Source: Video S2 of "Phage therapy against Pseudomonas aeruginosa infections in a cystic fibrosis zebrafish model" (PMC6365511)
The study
The authors inject Pseudomonas aeruginosa PAO1 into zebrafish embryos, either wild type or with cftr knocked down by morpholinos as a cystic fibrosis model, and test what a cocktail of four phages that infect PAO1 does to the infection.

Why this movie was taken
To follow infection live in the wild-type background (control morpholino). Two embryos are shown, one above the other. At 48 h post fertilization about 30 bacteria were injected into the duct of Cuvier; treated embryos then received phages in the yolk, about 30 min later in most experiments. Green is GFP made by the bacteria. The legend gives the upper embryo as bacteria only and the lower as bacteria plus phages; no label in the frames confirms this. Confocal, 10× objective, 300 µm z-stacks, stated interval 15 min. The printed clock runs from 0 to 56280 s (about 15.6 h); its zero is not stated to be the moment of infection. No scale bar.

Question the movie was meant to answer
How does the bacterial fluorescence in each embryo change over time, where is it, and do the two embryos differ?

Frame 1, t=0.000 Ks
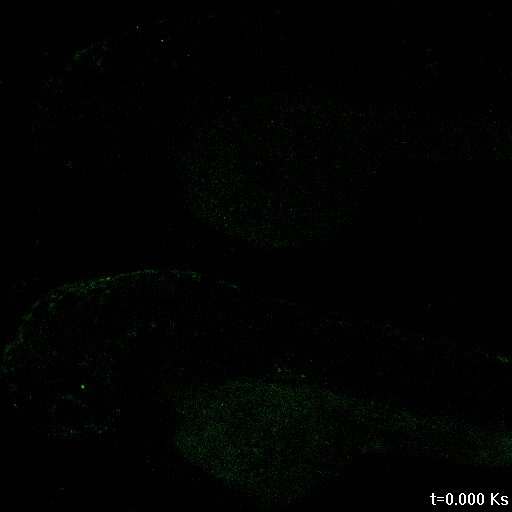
Two zebrafish embryos, about two days old, serve as hosts for *Pseudomonas aeruginosa*. Each has a head, a trunk, a large yolk and its tapering extension. The duct of Cuvier carries venous blood across the yolk to the heart, so bacteria injected there can circulate through the whole body. At this age the embryo depends on innate immunity: macrophages and neutrophils, unlabelled here, engulf bacteria, while adaptive immunity is not yet functional. The outcome is a race between bacterial division and killing by phagocytes. Phages could tip it by lysing bacteria, if they get from the yolk to where the bacteria are. GFP reports bacterial mass, not phages or host cells.

Neither embryo shows an established infection yet. The diffuse yolk signal and the faint outline of the skin over the head and back are probably autofluorescence, since about 30 bacteria could not fill a yolk. A few bright points, such as one near the eye of the lower embryo and a small cluster just dorsal to its yolk, could be bacteria or autofluorescent cells; only growth will tell. The lower embryo, reportedly the phage-treated one, already has the brighter yolk and skin, so each embryo must be judged against its own baseline.

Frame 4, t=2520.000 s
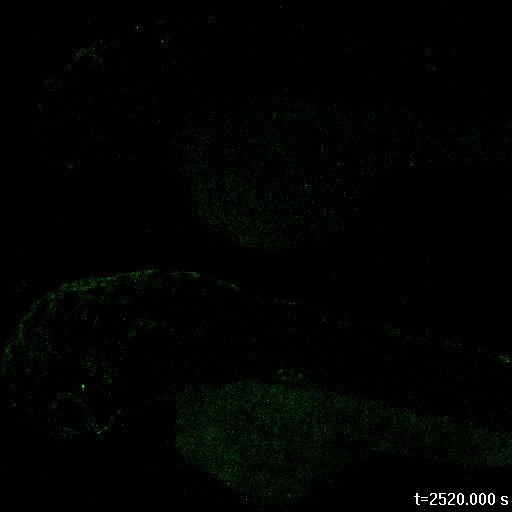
Neither embryo's infection has grown to a detectable size over these 42 minutes. Laboratory cultures of a related *Pseudomonas* strain double in 33 to 61 minutes at 37 °C, depending on aeration [PMC6234860], so at the cooler temperatures of a zebrafish embryo about one doubling is the most to expect. About 30 bacteria spread through the blood could double, hold steady or be engulfed without a visible change in GFP. This silence therefore says nothing yet about the phages.

The bright point beside the lower embryo's eye stays in place and does not enlarge, so it is not a growing colony so far; an autofluorescent cell or a few contained, non-dividing bacteria would both fit. The cluster dorsal to the yolk also persists without clear growth. Other specks appear in single frames only, so circulating bacteria cannot be told from detector noise. The yolk and skin of both embryos brighten together by a third or more, which is more likely a shared change in detection than infection or new pigment in both animals at once.

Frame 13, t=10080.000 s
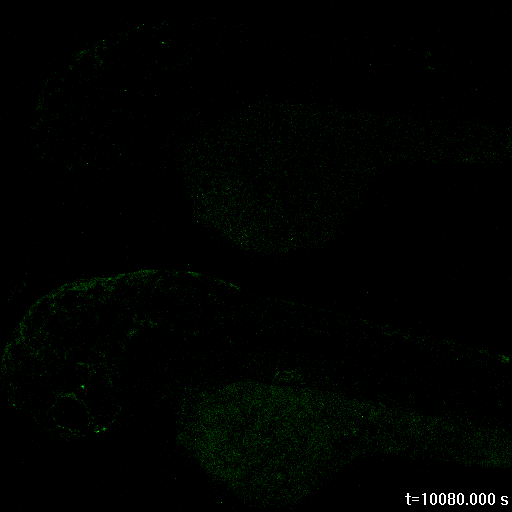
Neither embryo's bacteria have formed a detectable colony after 2.8 hours on the clock. Unchecked, about 30 *Pseudomonas* might by now have become a few hundred, but cells scattered through the blood or held singly inside phagocytes could still be lost in the background. The reportedly untreated embryo is just as quiet as the other, so the silence cannot be credited to phages.

The cluster dorsal to the lower embryo's yolk now looks less like infection. It keeps its place and size while resolving into a small closed outline, which probably marks the skin of the growing pectoral fin bud; a colony would be expected to fill in and brighten. The points beside that embryo's eye and over the upper embryo's head also stay put without growing, as autofluorescent or contained material would. The yolk and skin of both embryos brightened in step until about 1.9 hours and have since fallen back in step, so that glow follows the imaging and not either infection.

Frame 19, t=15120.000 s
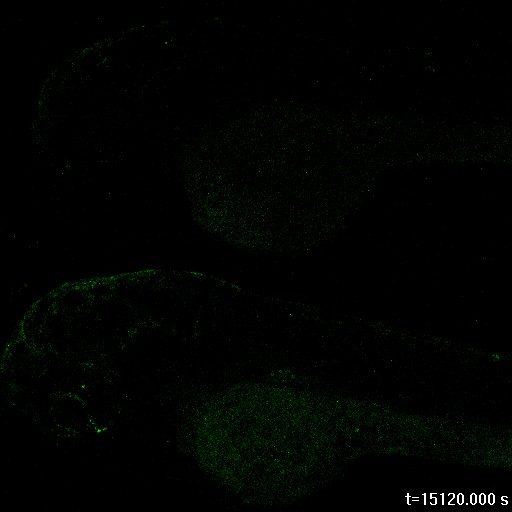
Neither embryo's bacteria have built up a detectable infection by 4.2 hours on the clock. If the bacteria were dividing freely in the blood, their numbers should be rising steeply by now, so the continued quiet probably means that phagocytes are holding them in check, that growth is slow, or that they are still too few and scattered to detect. The reportedly untreated embryo remains as dark as before, so there is still no phage effect to see.

One new candidate is a small spot in the lower embryo, where the yolk narrows into its extension. It recurs in place over about the last half hour, unlike detector noise, but faint specks were already there and it has not clearly grown; a few lodged bacteria or an autofluorescent cell would both fit.

The patch dorsal to that yolk has lost its closed outline and looks granular. Its position still suits the pectoral fin bud, but my identification is less secure; it has not expanded like a colony.

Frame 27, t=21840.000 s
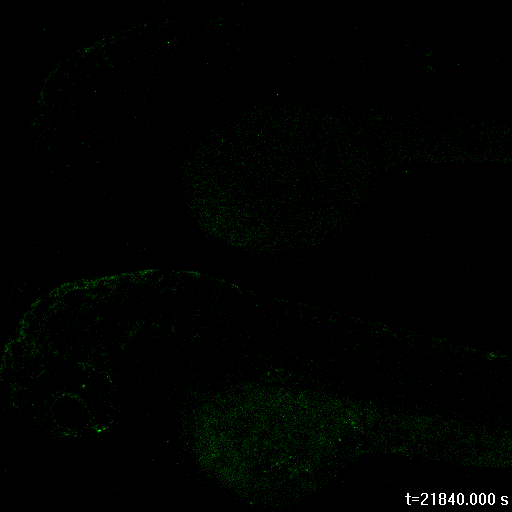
The lower embryo is gaining punctate sources on its yolk, the first change that could be infection. The spot where the yolk narrows is joined by a second in front of it, and both stand out clearly around 5.1 to 5.4 hours. By 6.1 hours the rear spot has become loose grains, the front one has shifted slightly, and more specks dot the ventral yolk.

Steady colony growth would not explain this rise and break-up. Macrophages patrol the yolk surface in embryos of this age, so bacteria being carried and digested by them would fit. Newly differentiating autofluorescent pigment cells are an alternative, and GFP alone cannot decide.

The upper embryo shows no comparable spots, so the first candidates appear in the reportedly treated animal. That gives no sign yet of phage benefit, though lysis could contribute to the fragmentation. The patch dorsal to the yolk briefly regained its closed outline, again favouring a pectoral fin bud.

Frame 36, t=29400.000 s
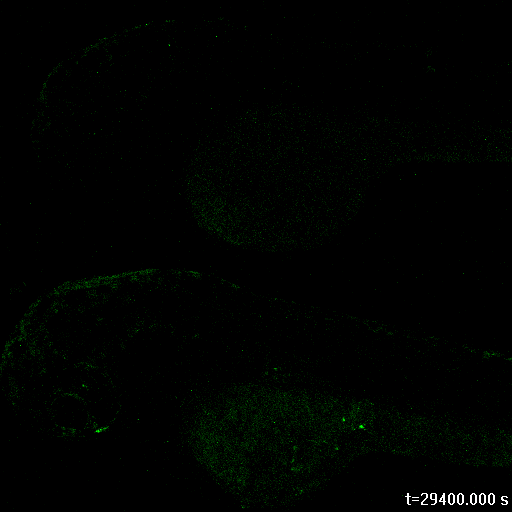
The lower embryo's scattered signal at the yolk's narrowing gives way to two compact, brighter sources, the strongest candidates for infection so far. The site holds only faint grains at 7.0 hours, gains a compact spot by 7.2 hours and has two by 7.9 hours; by 8.2 hours the rear one has shifted further back while its neighbour barely moves. Over that last hour their combined signal rises about fourfold.

Two doublings within an hour would be as fast as well-aerated *Pseudomonas* in culture at 37 °C [PMC6234860], so division alone probably does not explain the rise. Bacteria gathered or carried within a macrophage, perhaps while still multiplying, would fit the change in position too. A mobile or rounding autofluorescent cell remains possible, as do changes in depth if the z-stack does not capture the whole cell. The return of compact signal weakens my suggestion that lysis caused the earlier fragmentation.

Short streaks on the ventral yolk could trace elongated host cells, but this is a guess. In the reportedly untreated embryo a very faint point begins to recur near the eye in the last hour, too weak to interpret; its yolk still shows no focus.

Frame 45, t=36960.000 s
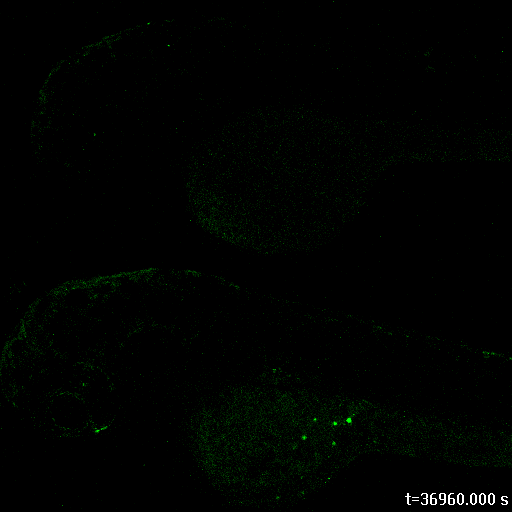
The lower embryo's candidate infection expands from two compact sources to at least five over the rear half of the yolk. A ventral spot brightens by 8.9 hours and another appears further forward by 9.3 hours, while the pair near the narrowing becomes larger and brighter. Signal above the yolk background roughly triples between 8.4 and 9.3 hours, then levels off: by 10.3 hours the forward and ventral spots have dimmed somewhat, although the rearmost remains strong.

Dividing bacteria could supply more signal, but the forward focus brightens about ninefold between consecutive frames, 14 minutes apart. That is arrival or entry into view, not growth, so phagocytes probably also gather or carry bacteria; the pair's slight forward drift could be cell movement or yolk reshaping. Dimming could reflect digestion, phage lysis or a change in depth. Autofluorescent cells remain possible, and the earlier streaks have faded, leaving my elongated-cell idea unsupported.

The upper embryo develops no yolk foci, but the faint point near its eye becomes clear and nearly triples since 8.2 hours while staying put. A small bacterial colony or a maturing pigment cell would both fit. If the legend's order holds, the treated animal still carries far more signal, with no visible phage benefit; one pair cannot separate treatment from differences in inoculum or immunity.

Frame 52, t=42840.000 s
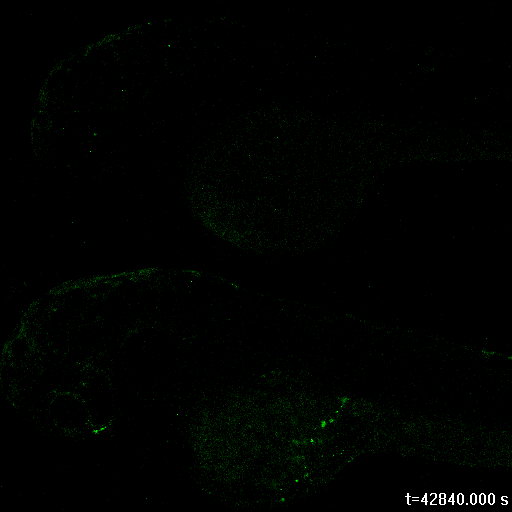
The lower embryo's candidate infection gathers into an oblique band across the rear yolk, then breaks into smaller sources. The bright rear focus drifts forward by about an eighth of the yolk's length and meets its neighbour by about 11.0 hours, then slows, while the foremost spot stays almost in place. By 11.9 hours a chain of dimmer grains runs from a new patch at the dorsal yolk edge toward the ventral side.

The total signal above the yolk background does not increase, which argues against freely expanding colonies. The yolk autofluorescence has thinned behind the chain, so the yolk may be reshaping and carrying attached cells with it; phagocytes crawling along that boundary, or along a developing vessel, would also fit. The fragmentation could come from digestion, cells separating, or phage lysis, and mobile autofluorescent cells remain possible.

The upper embryo, reportedly untreated, still has no yolk focus, but the fixed point near its eye keeps brightening, and the skin outline of its head brightens slightly relative to its yolk. Steady gain without movement suits a pigment cell or a small colony. The difference between the two animals still gives no evidence of phage benefit.

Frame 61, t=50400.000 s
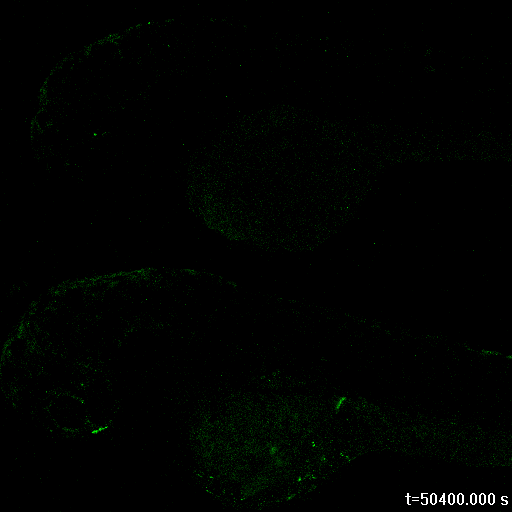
The lower embryo's most compact candidate for infection blinks in and out of view while an elongated source takes over at the dorsal yolk edge. The mid-yolk focus is bright at 12.1 hours, missing at 12.6, back slightly further forward at 12.8 to 13.1, then blurred and gone again by 14.0. A return within 14 minutes argues against digestion or phage lysis as the cause of the first loss; a cell moving in depth fits better. The embryo's total focal signal follows the same course, halving by 12.6 hours and largely recovering by 13.1. A second, soft-edged patch appears ventral to the focus at 12.1 hours and persists, perhaps a bacteria-laden cell lying deeper.

The dorsal patch sharpens into a short bar by 13.1 hours, nearly triples its signal and then barely moves. Bacteria in a spread phagocyte or along a vessel wall would fit, but so would a settled pigment cell. The streak on the ventral rim of the eye has brightened slowly without moving, which favours a pigment cell there. Small specks now reach the front of the ventral yolk, so signal is spreading as well as moving.

The upper embryo's point near the eye is still brightening slowly in place. It has no other growing focus, so a phage benefit remains unsupported.

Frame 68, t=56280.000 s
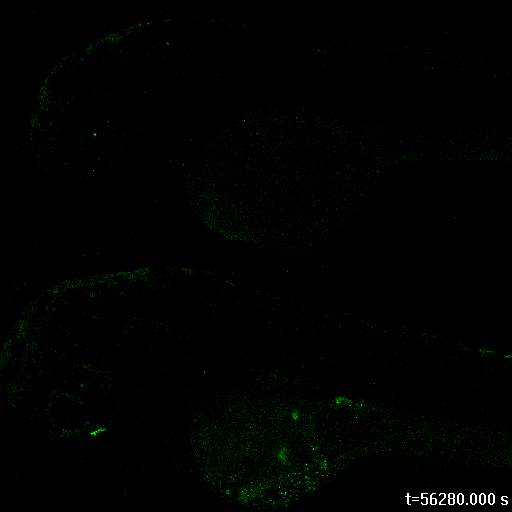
The lower embryo ends with its most widespread candidate infection, as specks over the rear and ventral yolk multiply steadily over the whole interval; those bright enough to count on the ventral yolk rise from about 11 to 28. A diffuse glow beneath them on the ventral yolk about doubles. Multiplying bacteria dispersing over the yolk would fit both, with the glow perhaps coming from bacteria out of focus or GFP released by lysed ones. Phagocytes breaking up their contents, or small autofluorescent granules, could also give specks.

The soft-edged patch on the mid-yolk keeps brightening, and by 14.5 hours the focus dorsal to it, lost at 14.0, reappears in nearly the same place. Both then stay nearly still, perhaps as bacteria-laden phagocytes that moved in depth. The dorsal bar bends by 14.9 hours and becomes a grainy row along the yolk edge, which weakens my settled-cell reading and suggests a cell changing shape or shedding material. The streak at the eye rim persists, still consistent with pigment.

The upper embryo ends with a clear but tiny point near its eye, and its yolk remains free of foci. With the legend's order, the movie shows no phage benefit; with the reverse order, it would be compatible with one. One pair cannot establish either.

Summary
Two zebrafish embryos host GFP-labelled *Pseudomonas aeruginosa* injected into the blood. GFP reports bacterial mass, which depends on bacterial division, killing by macrophages and neutrophils, and, if phages reach the bacteria, lysis. Host cells and phages are unlabelled. For about 4 h neither embryo shows detectable colony growth; their yolk and skin glow is probably autofluorescence, rising and falling together in both animals. From 5.1 h the lower embryo gains spots on its rear yolk. These break into grains by 6.1 h, return as compact sources by 7.9 h and become at least five foci by 9.3 h, when their signal levels off. By 11.9 h they form a chain of smaller grains across the yolk. One bright focus drops out of view at 12.6 h, returns at 12.8 h, and is lost and regained once more. By 15.6 h dozens of specks, a diffuse ventral glow, two mid-yolk patches and a grainy dorsal row occupy the yolk. This course fits bacteria multiplying while phagocytes gather and move them, though autofluorescent cells remain possible. The upper embryo develops no yolk foci, but one tiny fixed point near its eye emerges at about 8 h and brightens until the end.

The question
The movie answers this partly. The lower embryo gains GFP-channel signal on its rear and ventral yolk from about 5 h, with the clearest evidence at 29400, 42840 and 56280 s against the quiet frames at 0 and 10080 s. Its focal signal climbs to a plateau at 9.3 to 12.1 h, halves briefly at 12.6 h, recovers largely by 13.1 h and ends at its highest. The upper embryo's only clear focal gain is the point near its eye, about sevenfold from 8.2 to 15.6 h, plus a slow brightening of its head skin; its yolk is three to four times dimmer throughout, so weak infection there could be harder to see. The legend reports a rise in the upper embryo at 14 h after infection, and in the lower a rise at 10 h followed by a fall at 12 to 14 h. The clock's zero is not stated, but in these frames the lower embryo's fall is brief and the upper one's rise is minute. The companion cystic fibrosis movie is labelled with the bacteria-only embryo above, which supports the legend's order here; its untreated embryo accumulates yolk specks into a dense mass, the pattern the lower embryo here resembles more weakly. With that order this pair shows no phage benefit. One pair cannot confirm that every spot is bacterial or separate treatment from inoculum or immunity.

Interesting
First, yolk foci appear, shift and disappear within one or two 14-minute frames, and one brightens ninefold in a single step, faster than colony growth would explain. Phagocytes may be carrying bacteria in and out of view; I am moderately confident about movement, less about the carrier. Macrophage and neutrophil reporter lines, imaged in depth every minute or two, would test this, as would depleting macrophages.

Second, the rear yolk brightens relative to the front from about 5 h, then drops back to roughly its starting ratio as the chain of grains crosses it at 11 to 12 h. Yolk reshaping could carry attached cells along, or diffuse bacterial signal could have come and gone there; confidence is low. Uninfected and phage-only embryos, with yolk-membrane and vessel markers, would distinguish these.

Third, two fixed sources near the eyes brighten slowly in place: a short streak on the lower embryo's eye rim, visible by 1.4 h and roughly doubled by the end, and the upper embryo's point. A differentiating pigment cell is likelier for the streak; for the point, a pigment cell and a small bacterial colony are both open. Confidence is low to moderate. Spectral imaging, a non-fluorescent PAO1 control and a vessel reporter would decide.

